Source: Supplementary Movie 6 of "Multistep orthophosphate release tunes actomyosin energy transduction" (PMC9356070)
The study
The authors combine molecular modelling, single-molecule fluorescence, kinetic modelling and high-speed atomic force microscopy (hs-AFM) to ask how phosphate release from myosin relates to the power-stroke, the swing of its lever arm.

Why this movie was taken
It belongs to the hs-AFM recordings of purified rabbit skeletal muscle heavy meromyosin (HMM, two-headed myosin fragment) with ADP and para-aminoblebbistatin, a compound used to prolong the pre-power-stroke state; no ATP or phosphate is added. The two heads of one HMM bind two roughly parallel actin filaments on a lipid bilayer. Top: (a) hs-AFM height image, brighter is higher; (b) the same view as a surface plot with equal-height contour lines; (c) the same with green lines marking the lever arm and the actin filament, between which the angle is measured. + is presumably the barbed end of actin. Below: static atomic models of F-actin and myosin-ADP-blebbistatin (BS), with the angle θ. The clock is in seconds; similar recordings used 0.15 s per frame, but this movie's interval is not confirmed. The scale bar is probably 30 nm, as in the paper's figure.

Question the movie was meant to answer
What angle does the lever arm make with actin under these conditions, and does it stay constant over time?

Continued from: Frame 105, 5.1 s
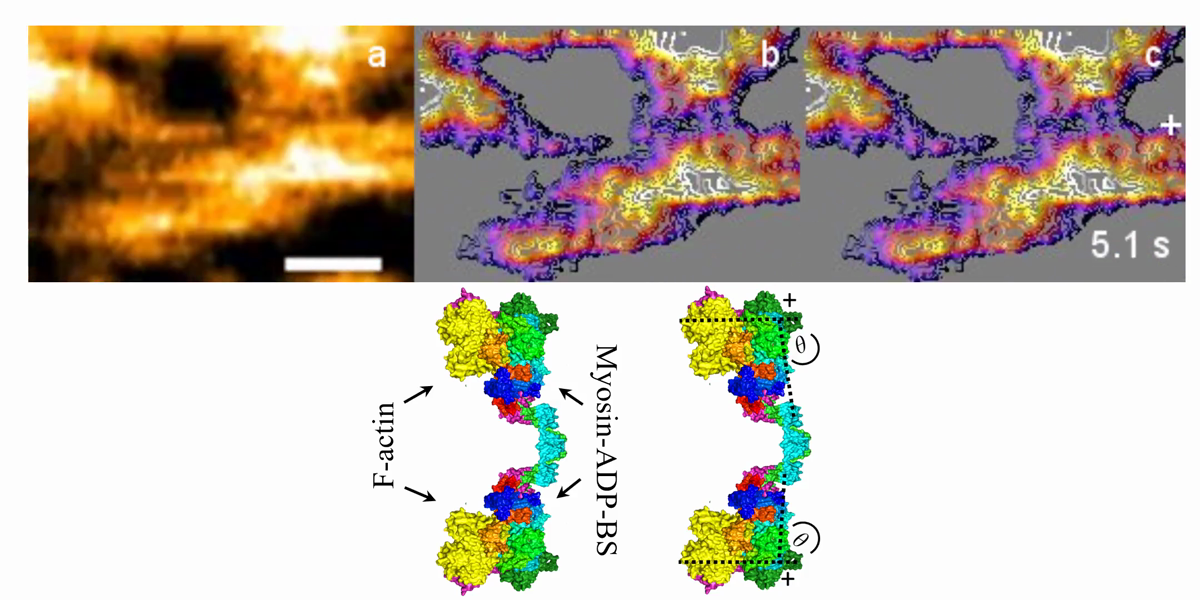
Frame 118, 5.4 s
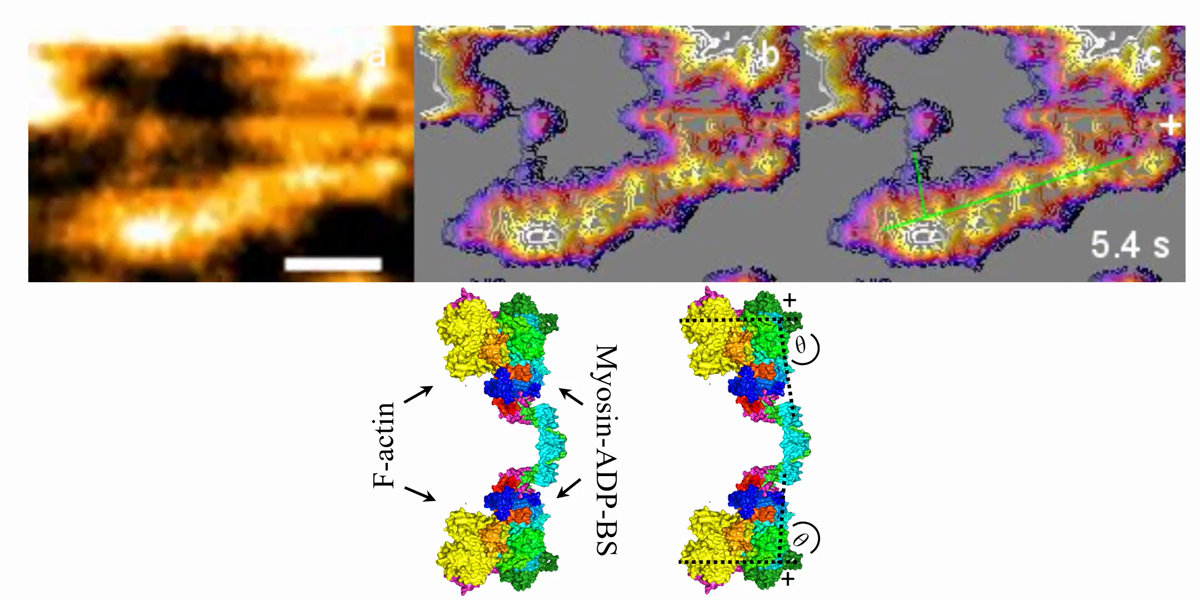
The HMM recovers a traceable lever within one frame of losing it, but at a more leaning angle. The lever base returns within about 5 nm of its place at 5.0 s, so the lower head probably stayed bound while its lever or junction was hard to catch, although quick rebinding would look similar.

A low spike stands on the lower actin at 5.2 s. By 5.3 s a thin neck joins it to the upper structure, and at 5.4 s that neck ends in a small globule, perhaps the head junction. The tallest spot now lies at the lever's base, as a bound motor domain might, but actin's own height varies too.

The authors' lines give roughly 60°, 57° and 82° on the + side, against 92° before the loss. The lean of about 32° has the size and direction of a swing to the post-stroke side. It appears across the gap, holds for two frames and then reverses. About two-thirds of it comes from the lever line and one-third from actin tilting from 15° to 27°; actin falls back to about 16° as the angle recovers. A reversible change between the two orientations is therefore possible, and actin pivoting beneath a tethered lever explains only part of it.

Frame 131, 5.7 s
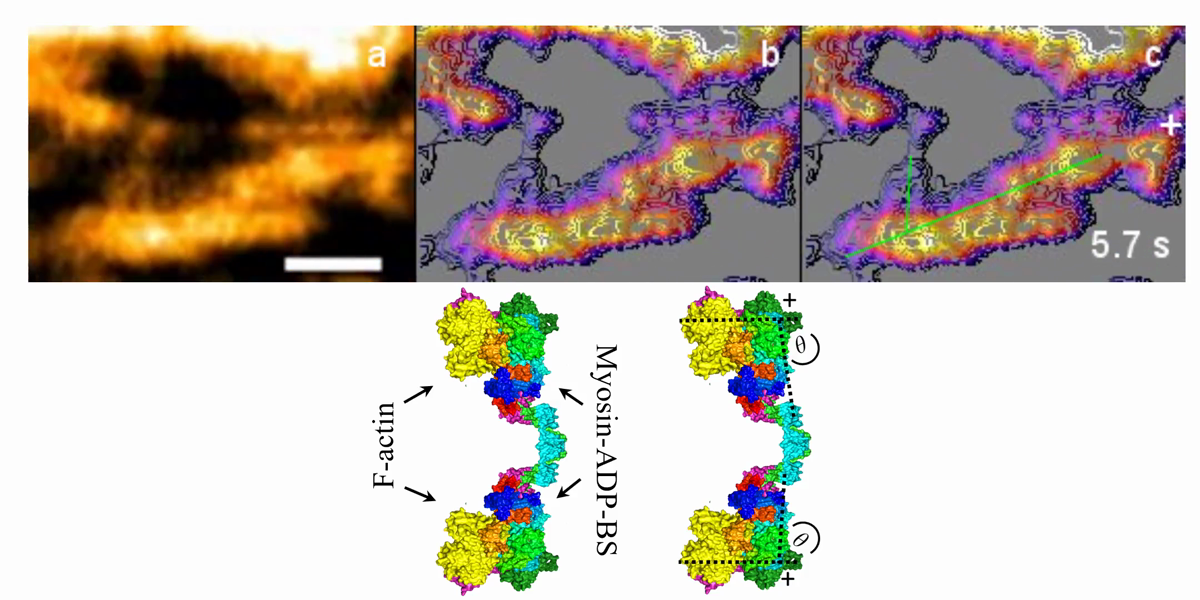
The HMM keeps a faint bridge to the upper structure while its lever leans toward the + side and comes partly back. The authors' lines give about 82° at 5.4 s, then 66°, 50° and 66° at 5.7 s. Unlike the previous dip, most of this one comes from the drawn lever, which leans about 25° while the actin axis tilts only about 6° more. The drawn base, however, lies 14-17 nm farther from the + end at 5.5 and 5.6 s and returns most of the way at 5.7 s, whereas the top moves by 8 nm or less. A swing about a bound head should instead move the top, so much of this lean probably lies in where the base is placed. The low, ragged stalk limits that placement. A real but reversible lean is not excluded, and its return within one frame step leaves no lasting new orientation.

The small globule in the neck is no longer distinct. By 5.7 s a broad, low base narrows upward, consistent with a bound head carrying a mobile lever or junction.

The lower actin now forks, as at 4.5 s, perhaps because two filaments overlap or one moved during the scan. The authors' axis follows the upper branch; the flatter lower branch would give roughly 85°, so part of the apparent + lean depends on which branch the head is bound to.

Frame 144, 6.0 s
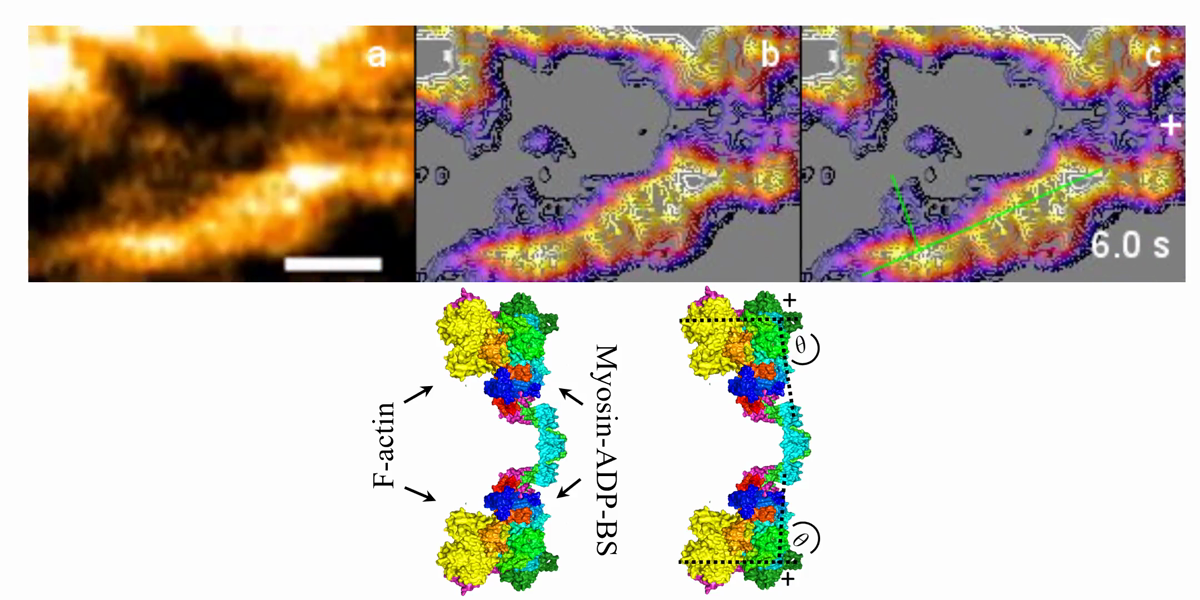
The HMM lever rocks back past perpendicular, drops out for one frame and then reappears near the same angle. The authors' lines give about 66° on the + side at 5.7 s, 94° at 5.8 s, no angle at 5.9 s and 87° at 6.0 s. This motion is away from the + end, opposite to a power-stroke, and actin stays tilted at 22-24°, so here the lever line itself moved. Its top shifts about 10 nm and its base about 5 nm, closer to a swing about a bound head than the previous lean. A change from the post-stroke side back to the pre-stroke side, without ATP, would look like this, and so would thermal rocking. The line now follows a short, low stub, which limits its precision.

The bridge is broken throughout this recovery. At 5.9 s the stub is nearly gone while a slender strand hangs from the upper structure, stopping short of the lower actin; by 6.0 s the stub is back within about 5 nm of its place, with a low islet in the gap. A bound lower head with a mobile junction would explain this, but brief release and rebinding would too.

The actin fork closes into one broad filament along the drawn axis, so the flatter branch no longer offers an alternative angle.

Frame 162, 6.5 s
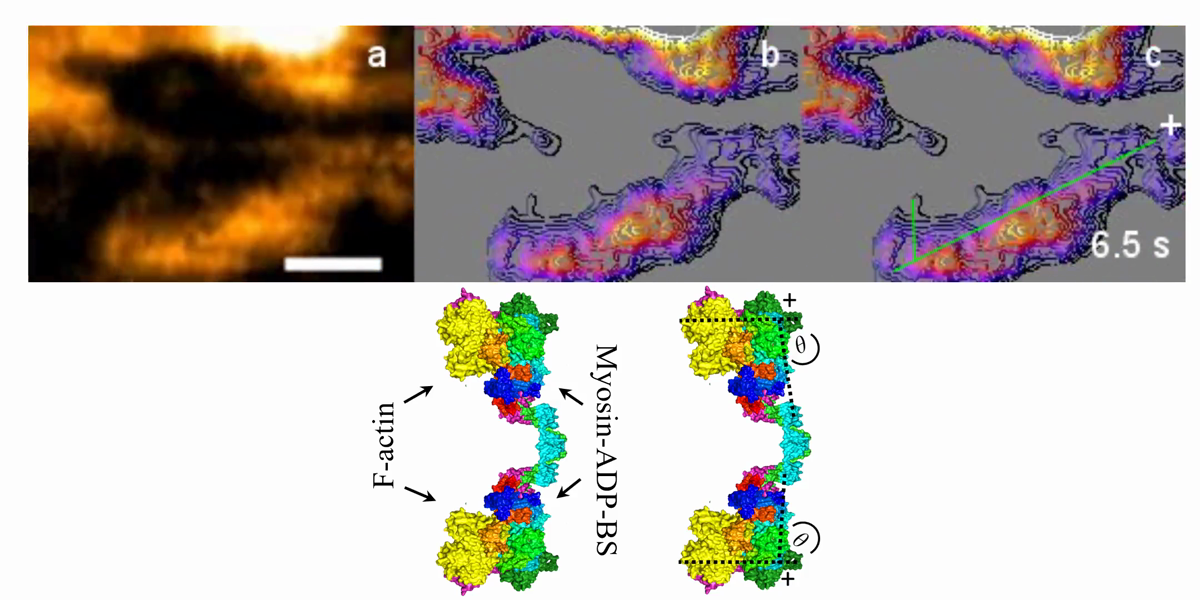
The HMM lever leans toward the + side and partly returns, while its bridge re-forms and then drops out. The authors' lines give about 87° at 6.0 s, 51° at 6.1 s, 53° at 6.2 s, and 65° at 6.4 and 6.5 s, near the starting angle. The lean lasts longer than earlier ones, has the direction of a stroke, and brings the angle into the range drawn for levers with ADP alone (44-71°). However, the initial drop comes largely from the drawn lever base lying roughly 12 nm farther from the + end, while its top barely moves. Actin's tall features do not shift with it, so ambiguous tracing or a changed contact is as plausible as a lever swing. The return is only partial: the angle stays below its 6.0 s value, so this need not be a passing wobble.

A ragged stalk lengthens at 6.1 s and forms a thin neck to the upper structure at 6.2 and 6.4 s, supporting a mobile junction between two heads. At 6.5 s only a tiny stub faces a spur ending in a small globule. Actin also reads lower then, so a low neck may simply be missed, and release is not established.

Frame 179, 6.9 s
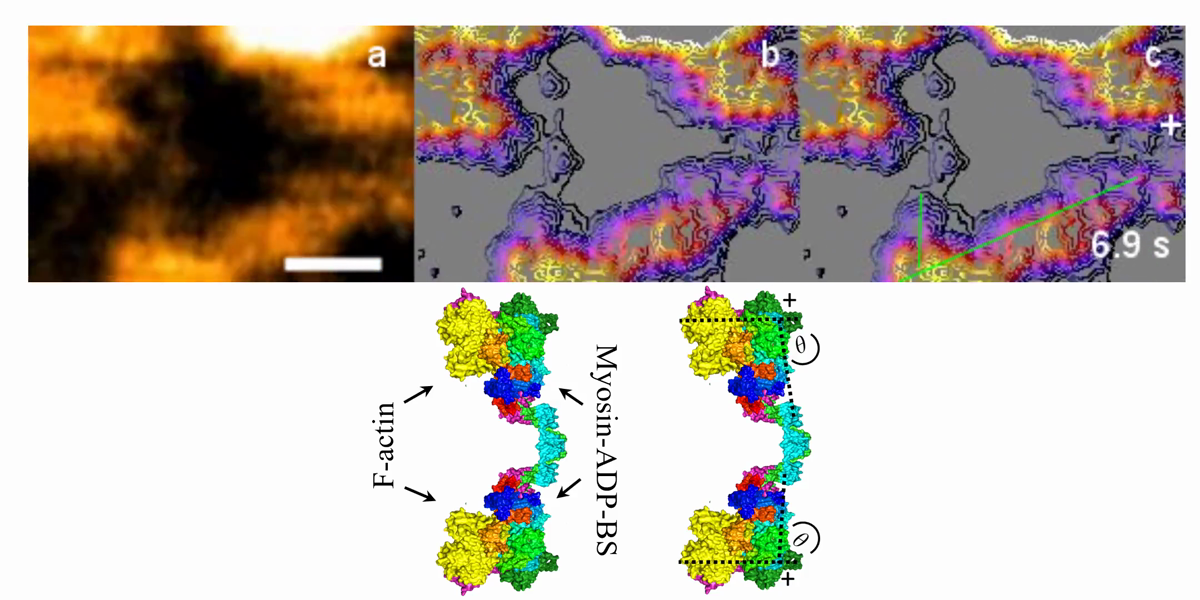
The HMM keeps its lower attachment and rebuilds its bridge while the lever holds a fairly steady angle, one of the calmer stretches of the record. The authors' lines give about 65° on the + side at 6.5 s, then roughly 62°, 63°, 54° and 66° at 6.9 s, with no progressive swing.

The tiny stub grows into a stalk with a small globule at 6.6 s, shrinks at 6.7 s, regrows at 6.8 s and joins the upper structure through a knobbly neck at 6.9 s. Its return near the same place makes lasting release at 6.5 s less likely. The globule may be the head junction, seen only when it moves slowly enough for the tip.

Every angle since 6.1 s is below 70°, lower than many earlier values and inside the range drawn in the companion recording with ADP alone (44-71°). The lower head may therefore now spend its time on the post-stroke side. However, the lever is still drawn near upright, on average as it was before 6.1 s, while actin tilts 24-33°. Actin pivoting beneath a lever restrained from above could produce the whole drop without any change in the head.

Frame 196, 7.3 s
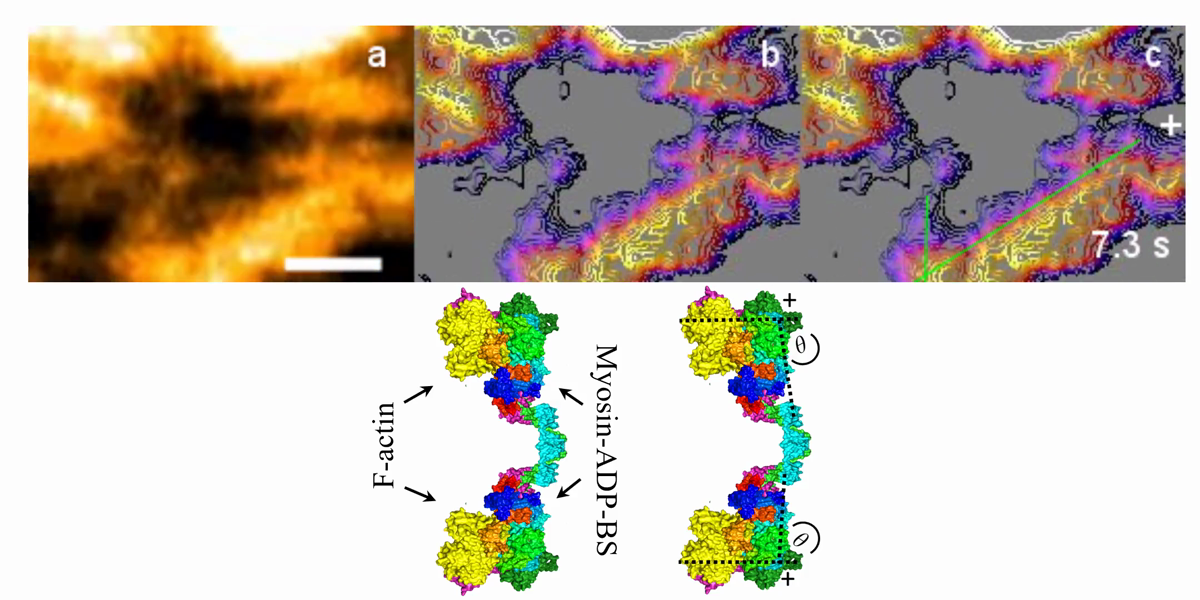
The HMM stays associated with the lower actin, and its lever keeps the lower angle range of the last second without swinging further. The authors' lines give about 66° on the + side at 6.9 s, then roughly 70°, 56°, 67° and 56° at 7.3 s. The dip at 7.1 s is mostly the lever leaning, but the last one is shared between the lever and actin steepening to about 32° beneath it. A lever restrained through the junction or upper head would show part of this, though a small lasting reorientation is still possible.

The knobbly neck becomes a globule on a thin stalk at 7.0 s, breaks up, shrinks to a hooked stub at 7.2 s and regrows with a globule by 7.3 s. That recurrence favours a mobile head junction over lasting release. Heights rise across both filaments at 7.3 s, so some of this regrowth may be a change in tip tracking.

Toward the + side, low links between the filaments appear, vanish and return, perhaps from another HMM or from loose actin touching.

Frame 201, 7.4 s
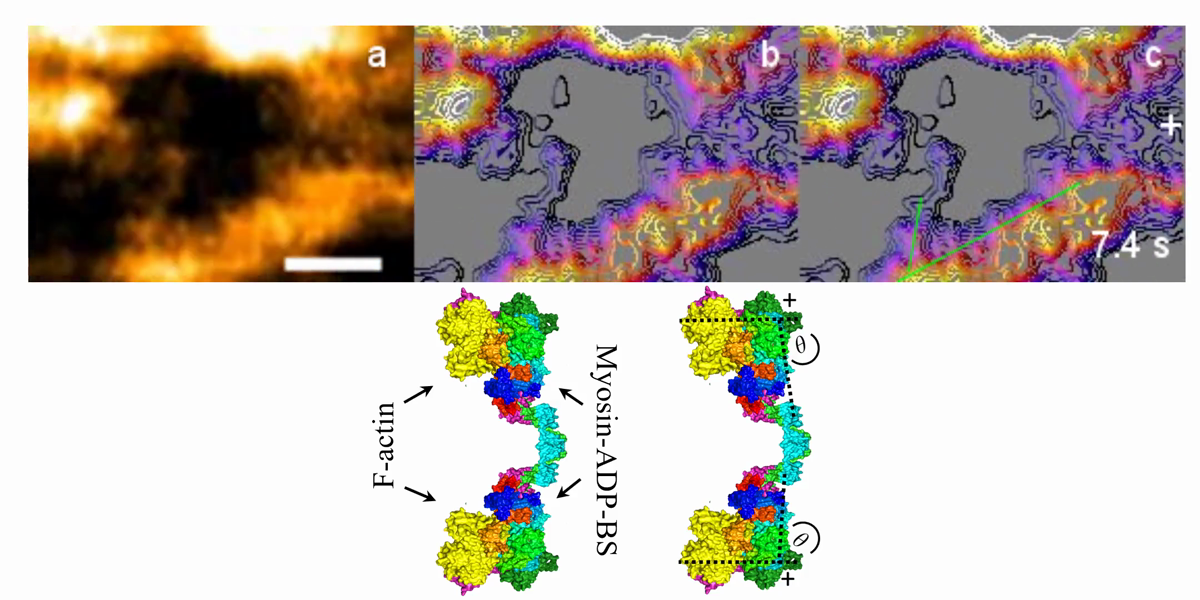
The HMM stays linked to the lower actin, with its lever still in the lower angle range and no further swing. The authors' lines give about 51° on the + side, against 56° at 7.3 s. That small change is within the usual wobble and comes mainly from the drawn base lying a few nanometres farther from the + end. The line also runs beside the visible stalk rather than through it, so the true lever direction is loosely constrained.

The globule on the stalk is now a slender, kinked strand joined by low contours to the upper structure. A flexible junction between two heads could give that shape, although attachment of the upper head is still not shown. Heights drop again in the gap and along much of both filaments, which supports the suspicion that part of the 7.3 s regrowth was tip tracking.

Toward the + side, the inner edge of the upper structure has become a low, ragged mesh reaching the lower actin, perhaps mobile filament or other HMM.

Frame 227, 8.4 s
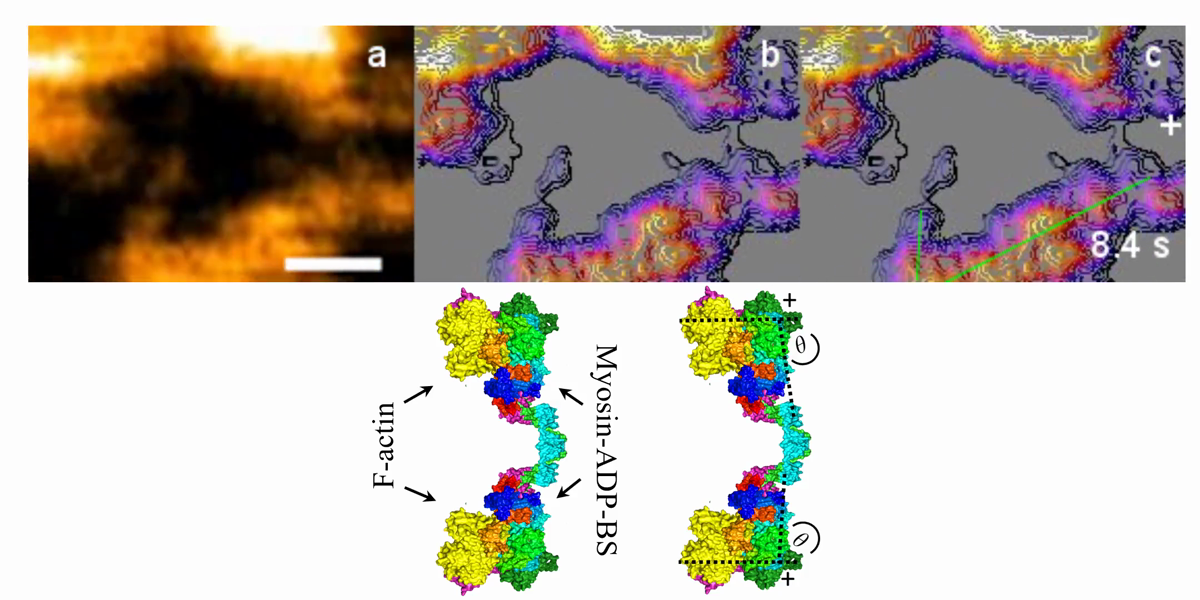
The HMM loses its traceable lower lever once more and recovers it a frame later, with no new orientation. The authors' lines give about 72° to actin on the + side at 7.6 s, then 61° at 7.9 s and 50° at 8.1 s, no angle at 8.2 s, and 65° and 60° at 8.3 and 8.4 s. Actin stays at roughly 25-31°, so the decline is mostly the lever leaning. After the gap the base is within about 2 nm of its place and the lean is partly undone. Thermal rocking or a reversible change of the lever would both fit, and no lasting stroke follows. All these angles are at or within the range drawn with ADP alone (44-71°).

A small globule changes partner. It is isolated at 7.6 s, joins both the upper structure and the lower stub at 7.9 and 8.1 s, ends the upper spur at 8.2 s when the stub is gone and at 8.3 s when a low stub has returned, and sits on the lower stub at 8.4 s. A head junction tethered from both sides could appear this way, but brief release and rebinding of the lower head remains possible. At 8.4 s the drawn lever base lies several nanometres off the drawn actin axis, so this angle is loosely constrained.

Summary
Each HMM head has an actin-binding motor and a lever arm, and in the normal cycle the lever swings toward actin's barbed end in a stroke coupled to phosphate release. Here the HMM meets the lower actin as a tall mass at 1.2 s, with its lever at about 65° on the presumed + side. It leans to about 47° at 1.3 s and is back near 70° at 1.4 s, a change the authors cite as a clear pre/post-stroke transition. From 3.2 to 6.0 s, after a gap in the clock, the lever swings in both directions between about 50° and 95°, while a stalk toward the upper filament forms, thins and breaks. The lever becomes untraceable at 4.4, 4.7, 5.1, 5.9 and 8.2 s, yet is traced again in the next available frame each time. Continued attachment with a mobile lever or junction probably explains this, though rapid rebinding would look similar. After 6.1 s the angles settle lower, about 50-70°, while actin lies more steeply than at the start. The lever is a low stub or thin stalk in many later frames. No lasting one-way stroke is visible, but reversible changes of stroke size are.

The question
This movie answers the question partly. The traced lever averages about 68° on the + side (SD 13°, 48 frames) and is not constant: 17 of 47 successive changes exceed 15°, and the mean falls from about 73° before 6.1 s to about 60° afterwards. The authors' ADP-blebbistatin model has a nearly perpendicular lever, while the companion ADP-only recording gives about 56° (44-71°, 25 views). Before 6.1 s the lever exceeds 80° in 9 of 30 frames, beyond anything drawn with ADP alone; afterwards it never does, and its mean is close to the ADP-only one. This fits the authors' view that heads here visit both pre- and post-stroke orientations, but does not prove it. This molecule's angles do not clearly form two groups, high values rarely last more than one frame, and lower angles tend to go with a lever base drawn farther from the + end. The frames at 1.2-1.6, 3.5-4.3 and 4.5-4.6 s give the best support; 4.9, 5.0, 6.5 and 8.4 s are weak because the lever is faint or short.

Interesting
1. The lever base returns within about 5 nm after all five losses. This suggests that a bound head has a flexible lever or junction, with moderate confidence. Faster scanning at lower tip force, alongside single-molecule fluorescence of labelled heads, could separate bending from detachment and rebinding.

2. The fall in angle after 6.1 s could be a shift to the post-stroke side, or actin turning under a restrained lever. Drawn actin steepens on average from about 15° to 28°, while the lever's own direction averages the same before and after. My confidence in restraint is low to moderate: between 1.6 and 3.2 s the lever turned with the actin, and the filament sometimes forks. Single-headed S1 on firmly anchored actin should remove the drift if restraint is right, and keep two angles if state switching is right.

3. A small globule in the gap joins the upper spur at 8.2 and 8.3 s and the lower stub at 8.4 s. It may be the head junction, tethered from both sides, but my confidence is low because it could be another fragment. A bulky tag at the junction could identify it.

